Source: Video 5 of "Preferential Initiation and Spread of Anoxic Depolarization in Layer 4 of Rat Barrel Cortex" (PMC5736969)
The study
The authors deprive 400 µm thick, live slices of barrel cortex from 16-23-day-old Wistar rats of oxygen and glucose (OGD, nitrogen replacing oxygen and sucrose replacing glucose) to mimic ischemia. They study anoxic depolarization (AD), a collective depolarization of neurons, across cortical layers.

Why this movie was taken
It belongs to a set in which slices were surgically cut above, below or through layer 4 (L4) before OGD; here the cut is above L4. No fluorescent marker is used. The slice is lit from below at 775 nm. Left panel, OIS: intrinsic optical signal, the change in light transmittance relative to baseline (brighter means more light passes, as when cells swell). Right panel, AD Front: first derivative of the OIS in false colour, showing where transmittance is changing; no colour bar is given. Printed labels between the panels mark the depths of L2/3, L4 and L5/6. The printed clock runs from 0 to 180 s, about 1 s per frame; its zero relative to OGD onset is not stated. Playback is 5×. No scale bar.

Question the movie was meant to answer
When the tissue is cut above L4, does AD occur in the layers on each side of the cut, and if so where, when and by what path?

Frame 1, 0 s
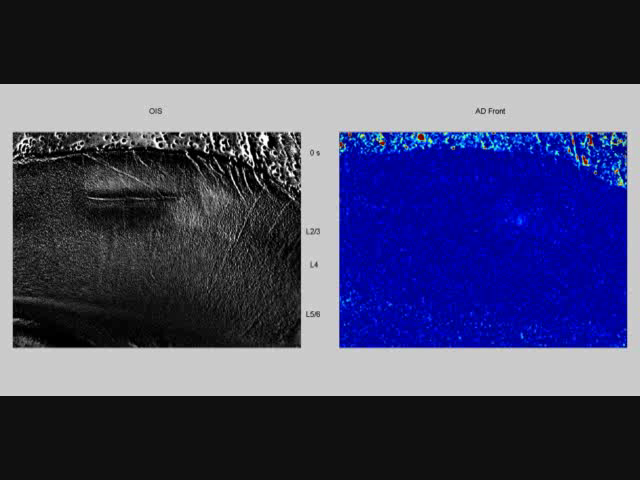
This is a living slab of barrel cortex, with its layers stacked from the pia, along the upper tissue edge, through L2/3 and L4 to L5/6. Thalamic input arrives mainly in L4, whose excitatory cells project strongly to L2/3, while astrocytes help clear potassium and glutamate. Neurons hold their resting potential by spending ATP on the Na⁺/K⁺ pump. Without oxygen and glucose the pump fails, potassium and glutamate build up outside cells, and neighbouring neurons can collapse together in AD; sodium, chloride and water then enter, and the swollen cells generally scatter less light.

The cut, a short slit roughly parallel to the pia, severs local vertical connections but leaves tissue continuous around both ends. The experiment therefore asks whether each side can depolarize independently or whether AD must travel around the slit.

Most of the cortex is not yet changing: the derivative is near baseline across the layers, except for a faint focus just deep to and beyond one end of the slit (the near end from here on). The side label level with it reads L2/3, but the pia curves down toward that label; measured from the pia directly above, the focus lies at about the depth marked L4, as expected just beneath a cut made above L4. Transmittance is also raised there and between slit and pia. The focus may be the start of AD, but one frame cannot separate that from local injury swelling, and the raised transmittance could partly reflect tissue displacement around the cut.

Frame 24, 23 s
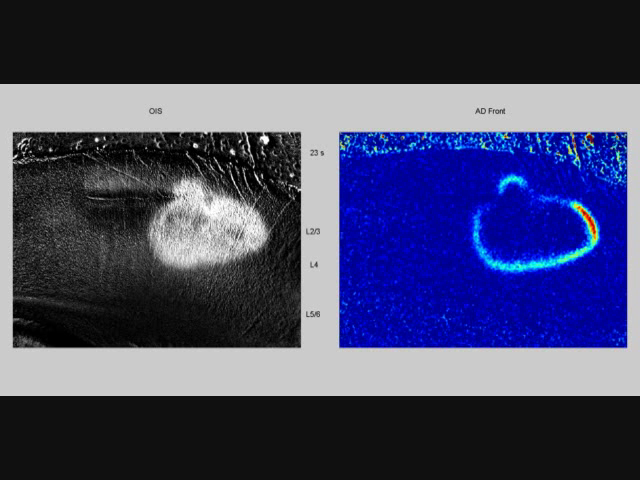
The focus was the start of AD: neurons there collapsed together and recruited their neighbours. The patch of raised transmittance became a spreading disc, and the derivative opened into a closed ring. Inside the ring tissue stays bright but has nearly stopped changing, so those cells have probably already swollen, while new swelling is confined to the rim. A second patch farther along the cortex, faint by 8 s and at about the same L4 depth beneath the curving pia, formed its own small ring and merged with the first by about 15 s, so more than one cluster was near threshold. Potassium and glutamate diffusing from collapsed cells probably drive the advance, which is fastest and sharpest at the lateral edge away from the slit.

A lobe has rounded the slit's near end toward the pia, while the front also advances more slowly beneath the slit; tissue directly between slit and pia is not yet invaded.

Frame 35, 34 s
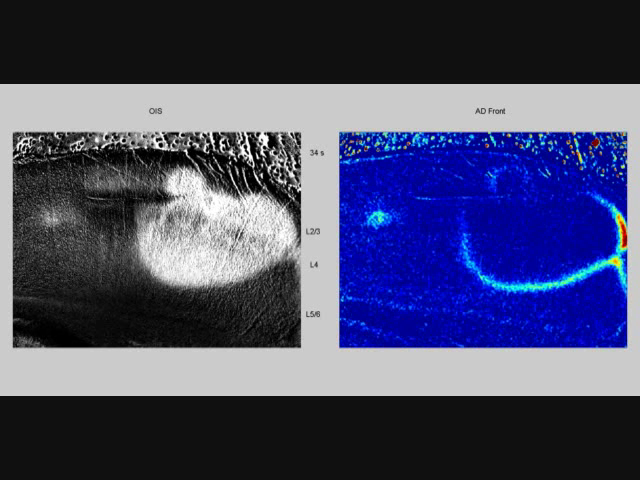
Neurons at a second, separate site are now starting to collapse: beyond the slit's far end and slightly deep to it, a focus emerges by about 32 s and is clear now, raised in both transmittance and derivative. Quiet tissue separates it from the main disc, so it probably ignited locally as pumps failed rather than being reached by the visible front. Like the first foci, it lies at about L4 depth beneath the curving pia, though layer identity remains inferred.

The first wave has spread fastest laterally, away from the slit, where it meets another front entering from outside the field. It also pushes deeper, toward L5/6, but creeps more slowly beneath the slit, at roughly a third of its lateral speed at the depth of the foci. The lobe around the slit's near end has grown toward the pia, yet its derivative has faded, so recruitment of superficial cells is weakening there; fewer susceptible neurons or potassium loss to the bath could explain this. Most tissue between slit and pia remains uninvaded. Thin derivative lines along the slit and pia probably reflect slight tissue movement, not AD.

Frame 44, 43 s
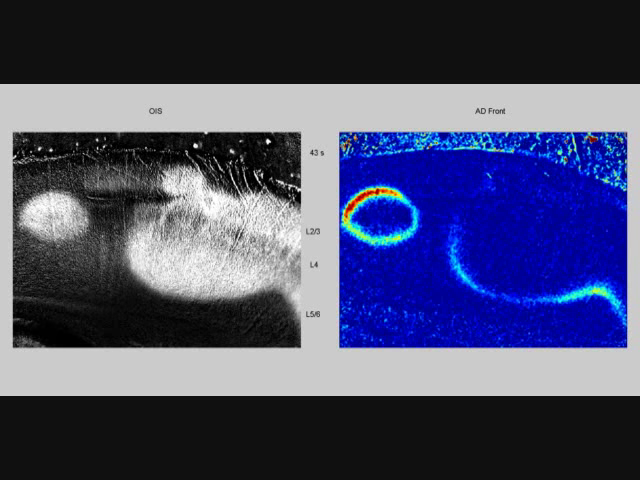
The neurons at the second site have crossed from local collapse to self-sustaining AD. By 38 s the focus had opened into a ring, and it now encloses a disc of swollen tissue that reaches the slit's far end. This wave spreads faster along the cortex than across its depth, and its derivative is strongest on the side toward the pia. The front is also strongest on its L2/3 side in uncut slices from this study, so this probably reflects larger or more abrupt swelling of superficial cells rather than an effect of the cut. A narrowing strip of uncollapsed tissue separates the two waves.

At the opposite side, the first wave has fused with the front from outside the field. Swelling stopped where they met, since cells there had already depolarized, and the joined front now pushes toward L5/6.

The lobe toward the pia has slowed to a crawl rather than stopping: its edge still creeps over the near end of the slit, but most tissue above the slit has not collapsed. Beneath the slit's near end, tissue at the depth of the foci levelled off well short of the brightness of deeper tissue, forming a dim band. Its cells may swell less, or dendritic beading, which scatters light and lowers transmittance in swollen tissue (PMC3137632), may already offset the swelling.

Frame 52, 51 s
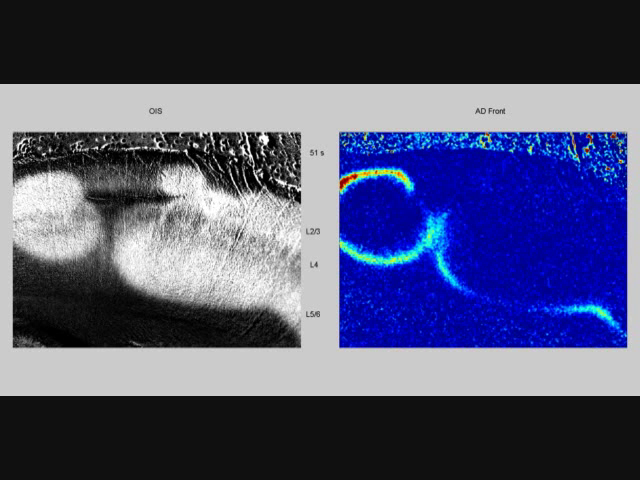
The two waves of neuronal collapse are now meeting beneath the slit's far end. Their derivative fronts touch and broaden into a patch reaching up toward the slit, while a narrow strip is still only partly swollen. Cells in that strip probably receive potassium and glutamate from both sides, so they may be collapsing almost together.

The second wave is also rounding the slit's far end. Its disc has become notched by the cut: the deeper part passes beneath, while a superficial lobe climbs toward the pia and now lies beside the tissue above the slit. The derivative is interrupted at the slit tip, as expected if AD needs continuous tissue. Tissue above the slit remains mostly uncollapsed, but it can now be invaded from this end too, while the first wave's lobe keeps creeping in weakly from the near end.

So far the second wave has advanced about equally toward pia and deep layers, although its derivative is much stronger on the superficial side, which fits larger swelling there rather than faster spread.

Toward L5/6, the first wave creeps on and its derivative has nearly vanished along the middle, suggesting weaker recruitment of deep cells.

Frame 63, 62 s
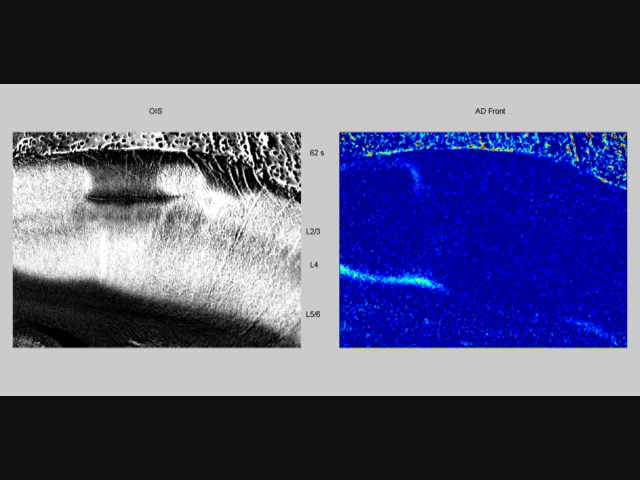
The two waves have become one: the neurons in the strip beneath the slit's far end have collapsed, and the derivative there has gone out because no uncollapsed cells remain to recruit. The strip closed first at the depth of the foci, at about 53 s, then progressively deeper to about 58-61 s; a thin sliver against the cut followed within a few seconds. A slightly brighter streak within this strip was already brighter than its neighbours at the start, so it says nothing about when these cells fell.

The joined front moves on toward L5/6, and its inward notch has nearly flattened. Cells in that notch probably received potassium and glutamate from both flanks and so fell sooner. Recruitment of deep cells is weakening, with the derivative now strongest beneath the second wave and nearly gone elsewhere.

The second wave's superficial lobe climbed close to the pia and has only edged past the slit's far end, its derivative now faint. The first wave's lobe has meanwhile crept over about the nearer quarter of the slit. Tissue between the two is still mostly unswollen, so AD enters it around both ends but very slowly. Its cells may be less susceptible without their L4 input, or better cleared of potassium near the bath.

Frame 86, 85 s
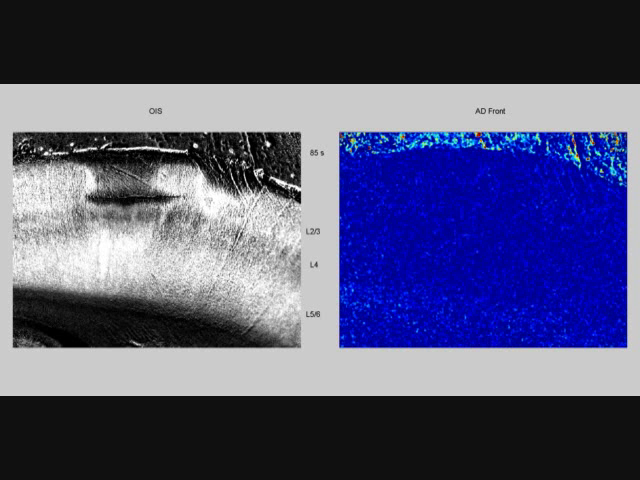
The strong wave of collapse beneath and beside the cut has run out of tissue it can recruit, while a far weaker one goes on above it. Cells on the deep side of the second wave kept falling for a few more seconds, advancing the swollen territory toward L5/6, but their derivative dwindled by 70 s and is now indistinguishable from background. The deep boundary has held still since about 78 s. Its step has smoothed into a contour roughly parallel to the layers, so the stop probably reflects a laminar change in susceptibility: perhaps deep-layer cells that release too little potassium and glutamate to ignite their neighbours, or the approach to white matter, which has few neuronal cell bodies.

Above the slit, the superficial lobes have lost any obvious derivative, but their swollen edges have not stopped. The near-end edge has crept from about a quarter to nearly a third of the slit's length since 62 s, roughly a tenth or less of the first wave's lateral speed, and the far-end edge has moved in only slightly. Such slow spread between collapsed flanks suggests that these cells sit only just within reach of the potassium and glutamate arriving from their neighbours. The tissue between the edges remains largely unswollen.

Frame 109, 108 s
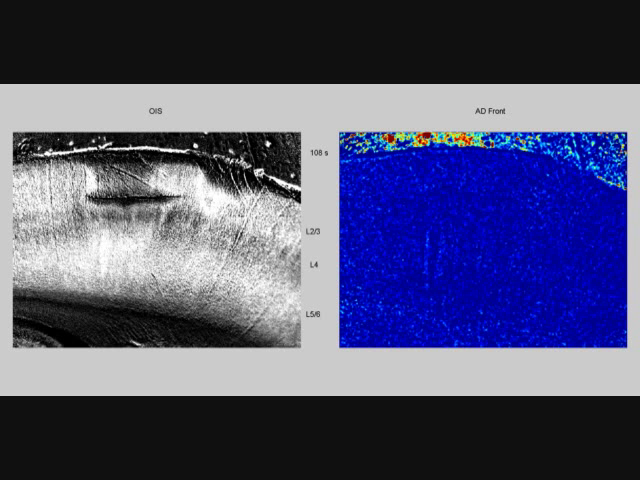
The cortex beneath the cut stays in its post-collapse state, while superficial cells are still being recruited very slowly. No new focus ignites, the derivative shows no obvious front, and the boundary with the deep tissue holds still. Yet between slit and pia the swollen territory keeps gaining ground from the near end and now covers about a third of the slit's length, with only a little progress at the far end. This is an advance of an existing edge, not a general brightening, although the tissue ahead of it also brightens slightly, as expected if its cells are loading gradually toward threshold. The faint pair of streaks running across the layers beneath the slit does not spread, so it is probably a slight shift of tissue or light rather than recruitment.

The middle of the tissue between slit and pia has now sat between collapsed flanks for nearly 40 s without full swelling. A delayed arrival therefore remains the likeliest outcome, although a slow depolarization with little swelling would escape this measurement.

Swollen tissue on both flanks and below has not returned to baseline, though the deeper part has dimmed slightly. The dimmer, layer-parallel band just beneath the slit persists. A quiet derivative means swelling is no longer changing quickly, not that neurons have repolarized.

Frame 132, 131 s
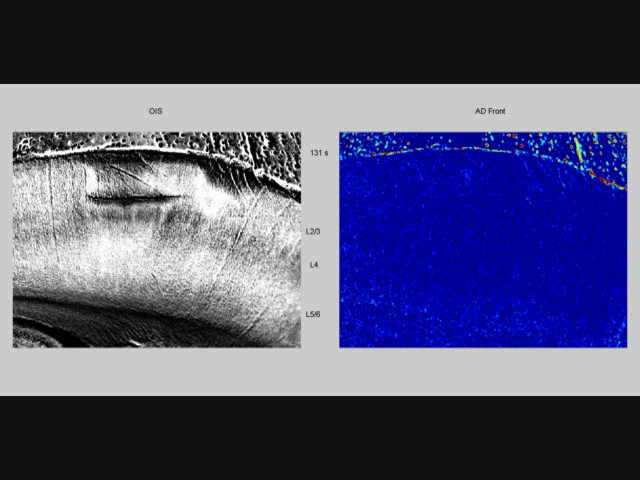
The superficial cells above the cut are still being recruited, and the edge that has crept in from the near end is gathering pace. Raised transmittance now reaches over nearly the nearer half of the slit, and a faint derivative patch has become detectable at its leading edge over the middle. The far-end edge has moved in much less. The tissue that remains dark is therefore mainly the middle and farther part, and a thin strip under the pia. That strip is probably layer 1, which has few neuronal cell bodies, and so may swell little or scatter differently even if its dendrites depolarize. Continued energy failure may be bringing cells ahead of the edge closer to threshold, which would let the same supply of potassium recruit them faster.

No new focus ignites, and beneath the slit and in the deep tissue the derivative stays at background. Brief lines along the slit near 111 s and 129 s vanished within seconds, and the lines along the pia lie beside a changing bath, so these fit slight movement rather than depolarization.

Swollen tissue beneath the slit stays well above baseline but has lost about a tenth of its rise. With OGD presumably continuing, cells lack the ATP to pump ions back out, so beading that scatters light is a likelier reason than recovery. The dimmer band beneath the slit persists.

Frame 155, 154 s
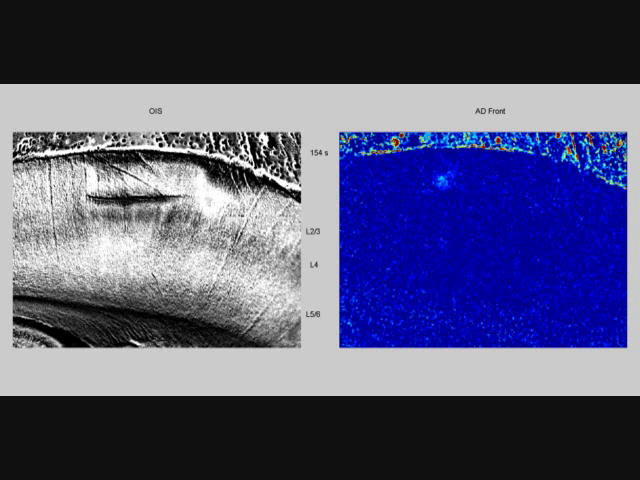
The superficial cells above the cut are collapsing more quickly now: the weak front that has crept in from the near end for over a minute has accelerated and is about to meet its counterpart from the far end. Its derivative patch, faint over the middle of the slit at about 131 s, travels steadily toward the far end and is compact and brightest now over the farther third. Transmittance rises behind it, so this is probably recruitment rather than movement, unlike the fleeting lines at 139 s. It covered about a quarter of the slit's length in the last 20 s, several times faster than before, though still slower than the first wave.

The front is continuous with the swollen lobe at the near end, which indicates that AD rounded the cut there and continued slowly. A fainter patch near the far end at about 135 s marks a second edge creeping the other way from the second wave's lobe. As the gap closes, cells in it probably receive potassium and glutamate from both flanks, while longer energy failure lowers what is needed to tip them; either could explain the brighter, faster end of the run. Sparse or better-buffered neurons, or loss of L4 input, could account for the earlier slowness. Slow swelling without full depolarization remains possible.

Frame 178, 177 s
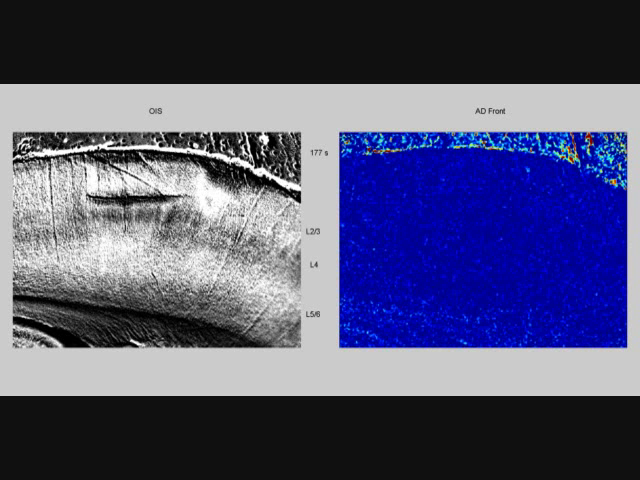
The last recruitable cells above the cut have collapsed, and the superficial front has gone out. Its derivative patch over the farther third of the slit has almost faded by 158 s and is gone by 162 s, after the edges creeping in from both ends met there; a small wedge just under the pia filled last. The tissue between slit and pia now stays bright along the length of the cut. The front probably stopped because no uncollapsed neighbours were left, much as the two larger waves did when they met. Brief lines along the slit, pia and deep fibre tracts near 166 s appear and vanish within a second or two, which fits slight movement rather than renewed AD.

Both sides of the cut therefore show an AD-like response: early and strong beneath it, from foci probably in L4, then late and weak above it, invading around both ends, mostly from the near one. The tissue above the slit keeps its raised transmittance, while deeper tissue has slowly lost about a fifth of its rise, perhaps from beading. The strip under the pia and the deepest tissue remain dark, and the optics alone cannot show whether cells there depolarized without swelling.

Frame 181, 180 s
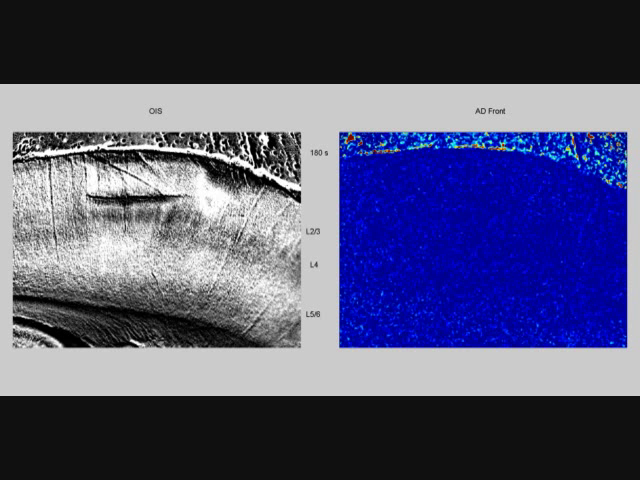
The cortex did not visibly change over these last 3 s: neurons on both sides of the cut remain in their post-collapse state and no new AD ignites. The derivative stays at background throughout the tissue, and the swollen territory above and below the cut remains bright. The lines along the pia flicker with the bath, and the speckle in the dark deep tissue has no advancing edge, so neither suggests recruitment.

The record therefore ends with no return toward baseline beyond a slow partial dimming of the deeper tissue, as expected if the Na⁺/K⁺ pump still lacks ATP, though optics cannot report membrane potential. In this slice the tissue beneath the cut ignited first and at separate sites. The tissue above it swelled later the farther it lay from the ends of the slit, up to about 100 s after the tissue directly beneath, behind weak fronts that crept in from both sides. That order favours invasion around the cut over independent ignition, since no separate focus appeared above it. Some seepage of potassium or glutamate across the slit cannot be excluded.

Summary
Cortical neurons need ATP to pump out potassium and sodium. When OGD stops the pumps, leaked potassium and glutamate can push neighbouring cells over threshold together, and the swelling cells let more light through. At 0 s a focus just deep to the slit and beyond its near end was already starting to collapse. It opened into a ring, fused with a neighbouring focus by about 15 s, and met a front from outside the field by about 34 s. A separate focus near the slit's far end ignited at about 32 s and formed a ring by 38 s. The waves met beneath the slit at about 51 s and closed by 58-62 s; these strong fronts were gone by about 70-85 s, short of the deepest tissue. Lobes had rounded both slit ends, and from them two weak edges crept into the tissue above the slit, mostly from the near end. The near-end edge, at first roughly a tenth as fast as the first wave, accelerated after about 130 s and met the far-end edge over the farther third of the slit at about 154-158 s. Swelling had not reversed by 180 s, apart from a slow partial dimming of deeper tissue.

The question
An AD-like response occurs on both sides of the cut. Below and beside the cut, AD starts at separate foci, at L4 depth measured from the local pia (0, 8 and 32 s), and fills the tissue by about 62-70 s. Superficial tissue at the slit's ends swells as lobes curl around them (from about 15 s at the near end, 51 s at the far end). Directly above the slit, swelling then advances continuously inward: it covers about a quarter of the slit from the near end at 62 s, a third at 85-108 s, nearly half at 131 s and about 70% at 154 s, when it meets the slower far-end edge. No separate focus appears above the slit, so the path is around the cut, from both ends. Tissue right against the cut brightened slightly ahead of tissue nearer the pia, so some seepage across the slit is not excluded. In recordings from the same preparation, depolarization peaks with the peak in transparency (PMC10034194), but optics alone cannot prove that the slow superficial swelling is full AD. Layer identity is inferred, and time since OGD onset is not stated; in later work with this preparation AD came 9.7 ± 3.2 min after OGD began (PMC6305551).

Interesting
First, separate foci ignited at similar depth, with quiet tissue between them at 43 s. Individual barrels, or patches with high synaptic demand, might reach threshold first. I am confident of the separate foci and fairly confident of L4 depth, but not of a match to single barrels; staining the same slices for cytochrome oxidase would test it.

Second, tissue above the slit was invaded far more slowly than the tissue around it. In the companion slices cut below or through L4, tissue on the pial side of the cut carried a brisk front, while tissue below the lower cut was invaded more slowly. Losing contact with L4 might therefore slow AD, though potassium loss to the bath or damage beside the cut could add to it. The slowness is clear, the cause is not, and each condition is one slice here. Potassium electrodes and patch recordings above the slit, compared with uncut slices, could separate these ideas.

Third, a layer-parallel band just beneath the slit, at the depth where the foci arose, brightened less than deeper tissue from the time it collapsed. A similar row of dim patches sits at the L4 label in uncut slices from this study, so it probably marks the barrels. Densely packed L4 cells may swell less, or may bead so quickly that scattering offsets swelling. I am confident that the band swelled to a lower plateau and unsure why; two-photon imaging of labelled dendrites during OGD would show it.

